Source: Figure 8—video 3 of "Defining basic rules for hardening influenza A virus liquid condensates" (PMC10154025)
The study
The authors examine viral inclusions, the cytosolic condensates of viral ribonucleoproteins (vRNPs) in influenza A infected cells. They test how temperature, component concentration and the drug nucleozin, which oligomerises the viral nucleoprotein (NP), affect their material properties.

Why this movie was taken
It is the vehicle (DMSO, no nucleozin) condition of a coarsening assay in cells with a dominant-negative form of Rab11a, a host protein associated with vRNPs. Live human A549 cells constitutively expressing GFP-Rab11a-DN were transfected with mCherry-NP, infected with PR8 virus, and given DMSO for 10 min before imaging, at 12 h post-infection. This is the merged view: green should be GFP-Rab11a-DN and red mCherry-NP, a proxy for vRNPs (the figure legend says so, but one companion video caption calls the second channel paGFP-NP). The yellow box is not explained. 1 s per frame; the clock runs from 00:00:00 to 00:01:59. Scale bar 10 µm.

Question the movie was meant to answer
How is NP distributed in these vehicle-treated cells, are any viral inclusions visible, and if so do they touch, fuse or change shape over about two minutes?

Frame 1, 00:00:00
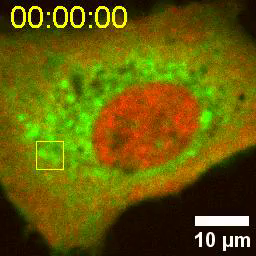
Influenza assembles its vRNPs, each a genome segment coated with NP, in the nucleus and exports them to the cytosol. In other work, vRNPs there bind active Rab11a on recycling-endosome membranes and gather near the endoplasmic reticulum into liquid inclusions, thought to help bring the eight segments together. This cell carries dominant-negative Rab11a, which should compete with the normal protein and weaken that link. With vehicle only, the movie asks what NP does without functional Rab11a and without nucleozin to cross-link it.

At 12 h post-infection, NP is about 1.6 times more concentrated in the nucleus than in the cytoplasm, apart from NP-poor patches that are probably nucleoli. Nuclear NP may include free mCherry-NP, since NP has its own import signals. Cytoplasmic NP is dispersed but not even: it is lowest in a ring a few micrometres wide around the nucleus, where membranes are densest, and higher toward the periphery and in the narrow strip between the nucleus and the nearest cell margin. No NP-rich inclusions stand out. Rab11a-DN is partly diffuse, but crowds into that same perinuclear zone with bright spots about 1–2 µm across; in other infected cells this mutant sits mainly at the trans-Golgi network (PMC6456594). The spots show no NP enrichment, so they are Rab11a-DN-bearing compartments rather than viral inclusions. Dispersed NP fits failed condensation, but one frame cannot show whether anything fuses.

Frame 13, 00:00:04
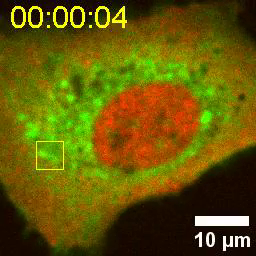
Over these four seconds the system stays in the same state: NP remains dispersed in the cytoplasm and concentrated in the nucleus, and no inclusion appears, touches another or fuses. The finest NP grain changes from frame to frame and is noise, but the broader mottling largely holds its pattern. Organelles that exclude NP would imprint such a pattern on a dispersed pool, and no patch in it has the contrast of a droplet. Free NP or single vRNPs too small to resolve, diffusing through the cytosol, would probably give this kind of haze.

The larger Rab11a-DN compartments, including the bright one pressed against the side of the nucleus, keep their places and stay separate, with only slight changes in outline. They are probably held by cytoskeleton or crowded among other membranes, though four seconds is too short to rule out slow movement. NP does not gather on them and is slightly lower at the one beside the nucleus, which supports the earlier reading that they are not viral inclusions.

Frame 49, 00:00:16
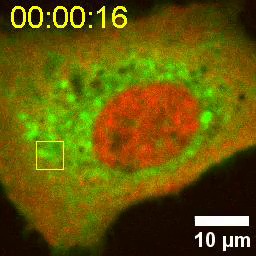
The cell still holds NP in a dispersed state: over these twelve seconds no NP-rich inclusion forms in the cytoplasm, so there is still nothing to touch, fuse or round up. Viral inclusions in cells with working Rab11a can fuse and split within seconds to tens of seconds, so their absence here now says a little more, and fits vRNPs that are not being concentrated on Rab11a membranes.

The larger Rab11a-DN compartments stay separate and nearly fixed, including the one beside the nucleus, which extends the earlier sign of confinement. Among them, finer Rab11a-DN membranes shift subtly: in the streak inside the marked box, the end nearer the nucleus dims by about a tenth by 16 s while the outer end keeps its brightness. That could be a tubule bending or partly leaving the focal plane, and it is not evidence of fusion. Gaps lacking both proteins also persist in this zone, probably organelles such as vacuoles or lipid droplets that exclude them.

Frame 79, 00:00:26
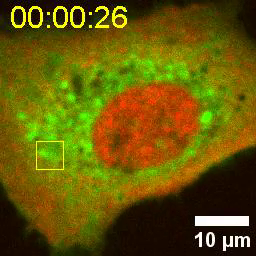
The cell keeps NP dispersed through another ten seconds: no NP-rich inclusion appears in the cytoplasm, and the nucleus shows no visible loss of NP. The NP-poor patches inside the nucleus hold their positions, as expected if they are nucleoli, while the finer grain around them still flickers as noise.

The Rab11a-DN membranes show two kinds of behaviour. The larger compartments, including the one beside the nucleus, stay separate and almost fixed. In the dense membrane zone along the broad side of the nucleus, away from the nearest cell margin, the finer network subtly rearranges, its bright patches changing outline and relative brightness around gaps that persist. Small membranes jostling or slipping through the focal plane would probably produce this, and I cannot follow any pair through a clear fusion. The streak in the marked box also persists without merging or splitting, so the earlier dimming of its inner part did not lead to an event. These membranes are therefore not frozen, yet their small movements are not accompanied by any local gathering of NP.

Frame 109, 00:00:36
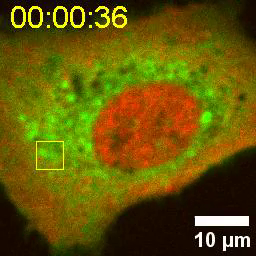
The cell still keeps NP dispersed at 36 s, with no round NP-rich inclusion in the cytoplasm and a nucleus that stays loaded around its fixed, NP-poor patches. One small NP-bright patch is visible in the NP-rich strip at the cell margin nearest the nucleus. NP there has been slightly raised since the start and is now only about a tenth higher, so it looks like the brightest part of the strip more than a new body. It carries no Rab11a-DN enrichment and has no droplet-like contrast. An inclusion there would be the first sign of NP gathering without this Rab11a pool, but so weak a patch cannot count as one.

The larger Rab11a-DN compartments remain separate, and the membrane network along the broad side of the nucleus keeps its gaps while its bright patches fluctuate in place. Such restrained motion would fit small membranes tethered or crowded together. In the marked box, the streak grows slightly fainter and more diffuse by 36 s without visibly joining a neighbour. The membrane has probably tilted or drifted out of focus, though dispersal into smaller pieces is possible.

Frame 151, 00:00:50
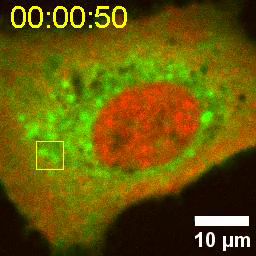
The cell keeps NP dispersed to 50 s. The weak NP-bright spot in the margin strip nearest the nucleus is still there in the NP signal, although it is harder to see where Rab11a-DN overlies it. It has neither sharpened nor rounded, and it stays close to the level of the rest of the strip. A persistent but weak rise of this kind fits locally thicker or organelle-free cytoplasm better than a condensate, so NP gathering without this Rab11a pool still has no support here.

In the marked box, the Rab11a-DN membrane becomes more distinct again as a short, slanted, patchy band. This favours tilting or a focus shift over the dispersal I considered earlier, although nearby membranes could have moved in. It may be one tubule or a row of vesicles, and I see no clear fusion or fission.

Along the broad side of the nucleus, Rab11a-DN patches keep fluctuating around persistent gaps, while the larger compartments stay separate. The mutant pool thus remains locally mobile, with no visible NP recruitment.

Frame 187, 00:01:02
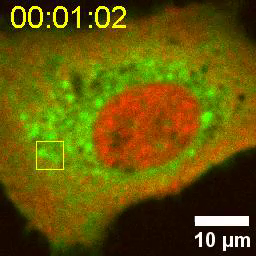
The cell still keeps its cytoplasmic NP dispersed after a minute. In the margin strip nearest the nucleus, the weak NP-bright spot now lies about 1 µm further along the edge than before, and has held that place since about 0:54. Either one loose NP-rich region shifted, or one part of the strip faded as its neighbour brightened. It carries no obvious Rab11a-DN and shows no fusion or clear rounding. It could be a small NP accumulation formed without this Rab11a pool, but its contrast over the strip is so low that locally thicker or organelle-poor cytoplasm is the simpler reading.

The Rab11a-DN compartments remain separate, including the one pressed against the nucleus. In the marked box, the membrane band persists, now stronger at its outer end than toward the nucleus, without a clear split. The nuclear NP-poor patches also hold their positions, consistent with nucleoli.

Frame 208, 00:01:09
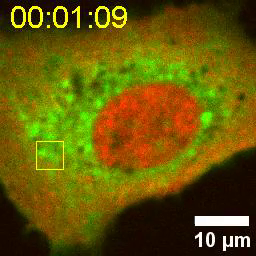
The cell keeps its NP dispersed to 1:09. The weak spot in the margin strip nearest the nucleus loses about a tenth of its NP signal and blends with the rest of the strip, without rounding up or meeting another patch. A local feature of the cytoplasm still seems more likely than a condensate, although a small accumulation loosening would look similar.

The nucleus remains loaded with NP. Four small foci inside it carry weak Rab11a-DN signal, about a third above the surrounding nucleoplasm and in spots slightly poor in NP. They have stayed in place since the first frame, so noise does not explain them. They may be folds of the nuclear envelope or Rab11a-DN inside nuclear bodies; the largest NP-poor patch lacks both proteins.

On the outer side of the compartment pressed against the nucleus, across a narrow gap, a faint Rab11a-DN patch begins to brighten at the end of this interval. The larger compartments stay separate, while the band in the marked box keeps its brighter outer end without a clear split.

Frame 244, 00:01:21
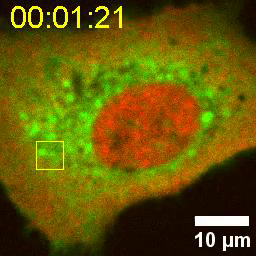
The cell still holds NP dispersed at 1:21, with no NP-rich inclusion and so no contact or fusion to follow. The margin strip nearest the nucleus remains NP-tinted with only weak, fluctuating highs, which further weakens the case for a condensate there.

The main change is in the Rab11a-DN pool. The faint patch on the outer side of the compartment pressed against the nucleus becomes a distinct spot by about 1:12, roughly half as bright again as its surroundings, and then stays. It has also crept about a micrometre since the start, too slowly for a motor run. A vesicle cluster drifting into the focal plane would probably do this. NP does not rise there, so it is another Rab11a-DN compartment, not an inclusion.

Along the broad side of the nucleus, a Rab11a-DN punctum visible since early on now has a second one clear beside it. On the flank beyond the marked box, the larger compartment has moved about 0.7 µm toward the nucleus and the box-free side, mostly since 0:50, without meeting its outer neighbour. The compartment pressed against the nucleus stays put, as do the weak Rab11a-DN foci inside the nucleus.

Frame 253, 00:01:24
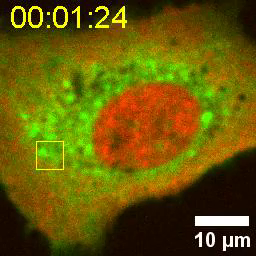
The cell stays in the same state over these three seconds: NP remains dispersed in the cytoplasm and loaded in the nucleus, and no inclusion appears to touch or fuse.

The pair of small Rab11a-DN puncta along the broad side of the nucleus stays resolved, with a dimmer stretch between them throughout, among a patchy network around its persistent gaps. They therefore neither fuse nor disperse, and look like two small membranes held beside the nuclear envelope. The spot that appeared near the compartment against the nucleus also remains. The larger compartments stay separate, including the neighbouring pair on the flank beyond the marked box. The membrane in the box still keeps its brighter outer end.

The weak Rab11a-DN foci inside the nucleus are unchanged, although they stand out unevenly where NP overlies them. Their fixed positions still favour envelope folds or nuclear bodies over drifting membrane.

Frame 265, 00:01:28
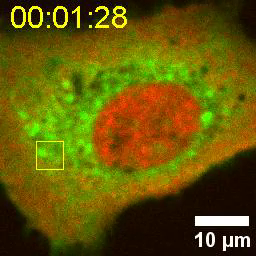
The cell still keeps its cytoplasmic NP dispersed over these four seconds. No inclusion appears near the Rab11a-DN membranes or along the margin nearest the nucleus, so there is again nothing to fuse or round up.

Inside the nucleus, the NP-poor patches stay put, and the weak Rab11a-DN foci stay with them at the same strength. The strongest, near the nuclear edge that faces the close margin, is somewhat fainter than in the opening seconds, as slow bleaching or a small focus change would produce. Membrane folded into the nucleus, or Rab11a-DN held in a nuclear body, would explain such a fixed signal; nothing here separates the two.

The Rab11a-DN compartments remain separate, including the one against the nucleus. The outermost on the flank beyond the marked box is elongated and slightly tilted without meeting its neighbour, and the membrane in the box keeps its brighter outer end. Such small movements still fit tethered or crowded membranes.

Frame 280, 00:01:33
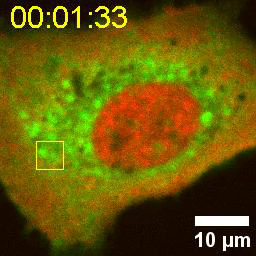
The cell keeps its cytoplasmic NP dispersed to 1:33, with no clear inclusion to touch or fuse. A small NP-tinted patch at the margin nearest the nucleus is no stronger than the rest of the NP-rich strip, lacks obvious Rab11a-DN and does not round up, so it is an uneven part of the cytoplasm or noise.

The clearest movement is among organelles that exclude both proteins. Beside the long gap on the nuclear flank, a neighbouring gap changes from a blunt patch to an elongated, slanted one by about 1:32, pointing toward a fainter gap close by so that the two together look like a slit. A flexible organelle bending or tilting into focus would do this; the elongated shapes make mitochondria a possible alternative to the vacuoles or lipid droplets I suggested earlier, but nothing here labels them.

The Rab11a-DN compartments stay separate. The one against the nucleus keeps its oval shape, about 2.4 by 1.7 µm, and the outermost on the flank beyond the marked box stays elongated, so neither is rounding up and none merges.

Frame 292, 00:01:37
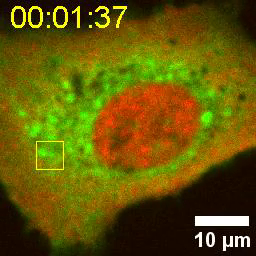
The cell still has NP dispersed through its cytoplasm, with no inclusion to touch, fuse or round up. The NP-rich strip at the margin nearest the nucleus stays weakly uneven, with nothing in it that lasts as a droplet.

The organelle beside the long gap keeps its slanted, elongated outline to 1:37, with the fainter gap still beyond it. The stretch between them is partly filled with Rab11a-DN signal, so they may be two organelles or one body crossed by membrane. I would not call it division.

Along the broad side of the nucleus, the two Rab11a-DN puncta are most clearly resolved around 1:35 and remain separate afterwards, again without a traceable fusion. The compartment against the nucleus does not change shape. On the flank beyond the marked box, the outermost compartment begins to shift, by about 0.4 µm in four seconds, while its neighbour stays. None of these membranes visibly gathers NP.

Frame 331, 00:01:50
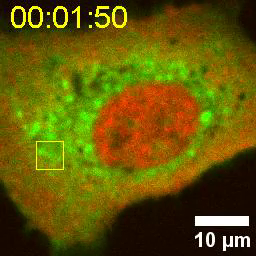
The cell still shows no cytoplasmic NP inclusion at 1:50, so nothing is there to fuse or round up. A broad NP-tinted area in the peripheral cytoplasm has no droplet-like edge, and probably reflects more NP relative to Rab11a-DN away from the perinuclear membranes.

The outermost Rab11a-DN compartment on the flank beyond the marked box makes the clearest move: about 0.7 µm, mainly away from the nucleus, by 1:44, and then it pauses without clear dimming. That is about 0.1 µm per second, far below the roughly 1.5 µm per second of vRNP-carrying vesicles on microtubules in other infected cells (PMC3120830), so it better fits drift on a loose tether. Its neighbour, itself now about 0.9 µm from its starting place, does not follow it outward. The two stay separate, as does the compartment against the nucleus.

Along the broad side of the nucleus, the persistent Rab11a-DN puncta form part of a curved row of separate patches. They are probably vesicles beside one another, though a tubule in view could look similar; no fusion can be followed. In the marked box, the membrane's brighter outer end fades into a patchier band.

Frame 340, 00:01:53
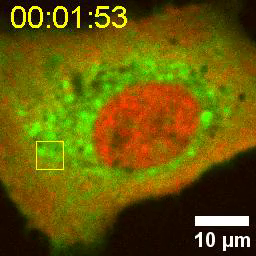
The cell still keeps its cytoplasmic NP dispersed over these three seconds, and no inclusion forms to touch or fuse, while the Rab11a-DN membranes go on jostling in place.

Along the broad side of the nucleus, the puncta next to the nuclear edge stay in place and resolved, while the fainter patches around them change relative brightness. This fits neighbouring vesicles better than one stable tubule, although a tubule bending out of focus could look the same. On the flank beyond the marked box, the outermost compartment dims a little and slips back about a third of a micrometre toward the nucleus. A reversal this small supports motion on a loose tether over directed transport, though it is close to the blur of the spot. In the marked box, the membrane's outer end brightens again, so its fading at 1:50 was probably a focus change rather than loss of membrane.

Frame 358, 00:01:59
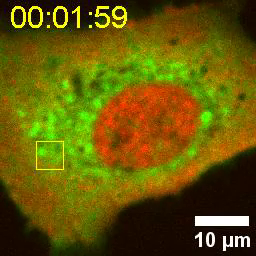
The cell ends the two minutes as it began, with NP loaded in the nucleus and dispersed through the cytoplasm in an unchanged ratio of about 1.6, and with no inclusion that touches, fuses or rounds up. Brief NP-tinted flecks along the margin nearest the nucleus still do not stand out as droplets. The large NP-poor nuclear patch stays in place while the grain around it flickers, so the nuclear pool shows no real rearrangement.

The Rab11a-DN membranes keep shifting locally. In the marked box, the outer end tightens into a compact spot by 1:59 while the inner part weakens, and a small compartment near the one pressed against the nucleus dims slightly. Both probably reflect focus changes; I cannot trace a fission or fusion.

Overall, this fits vRNPs failing to condense without functional Rab11a. In companion movies, a nucleozin-treated Rab11a-DN cell holds dozens of distinct NP puncta, and a cell with extra working Rab11a carries large inclusions of NP and Rab11a, so NP gatherings would have been visible here. Free mCherry-NP could still mask vRNP clusters too small to resolve.

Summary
Influenza vRNPs leave the nucleus coated in NP. In other work, active Rab11a on recycling-endosome membranes helps gather them into liquid inclusions near the endoplasmic reticulum. Here dominant-negative Rab11a should weaken that link, with no nucleozin to cross-link NP. From 0:00 to 1:59 NP stays about 1.6 times more concentrated in the nucleus than in the cytoplasm, around NP-poor patches that are probably nucleoli. Cytoplasmic NP is dispersed, lowest in the membrane-rich ring around the nucleus and higher at the periphery. A strip at the cell margin nearest the nucleus is NP-rich throughout; its weak highs wander by about a micrometre but never round up. Rab11a-DN is partly diffuse and crowds around the nucleus; in other infected cells it sits mainly at the trans-Golgi network (PMC6456594). Its bright compartments stay separate and are not enriched in NP. Their movements are slow: one near the compartment against the nucleus brightens by about 1:12 and stays, one on the flank beyond the marked box drifts about 0.9 µm, and its outer neighbour moves about 0.7 µm from 1:37 to 1:44, then partly back. Two puncta along the nucleus stay resolved. This fits tethered or crowded membranes, and no fusion or fission can be traced. Four weak, fixed Rab11a-DN foci also persist inside the nucleus.

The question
The movie answers the question. NP is nuclear and dispersed in the cytoplasm, and no NP-rich inclusion is visible, so none can touch, fuse or change shape. The frames at 0:00, 0:36, 1:21 and 1:59 show this state unchanged. The round bodies are Rab11a-DN compartments, including the one beside the nucleus, where NP is slightly lower than around it. In companion movies, a nucleozin-treated Rab11a-DN cell holds dozens of NP puncta, and a cell with extra working Rab11a has large NP inclusions that join and split within seconds, so comparable bodies would have been seen here. Earlier work in fixed Rab11a-DN cells also found diffuse NP (PMC6456594). The result fits failed vRNP condensation without functional Rab11a. However, clusters below resolution could be missed, mCherry-NP does not separate free NP from vRNPs, and one cell cannot establish the cause.

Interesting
1. NP remains enriched in the nucleus at 12 h, although the cytoplasm holds plenty. It may be excess transfected NP, slow vRNP export, or a poorly infected cell, which would also lack inclusions. I am confident of the pattern, not the cause. Staining this cell for M2, and probing viral RNA by FISH, would separate these.

2. The compartment beside the nucleus holds its place to within about 0.2 µm for two minutes. It contracts slightly in the first seconds, from about 2.8 to 2.4 µm long, then keeps an oval outline. It could be a tethered cluster of vesicles, a piece of trans-Golgi network or one endosome. I am confident of its confinement and unsure of its structure. Super-resolution imaging or correlative electron microscopy with a trans-Golgi marker, then nocodazole, would test this.

3. A small gap lacking both proteins, in the outer cytoplasm away from the marked box, is faint at 0:00 and deepens gradually: NP there is about a third below its surroundings at first and about half by 1:59. A lipid droplet or vacuole probably moved into focus; new formation is less likely. Z-stacks with lipid and endolysosomal dyes would tell.

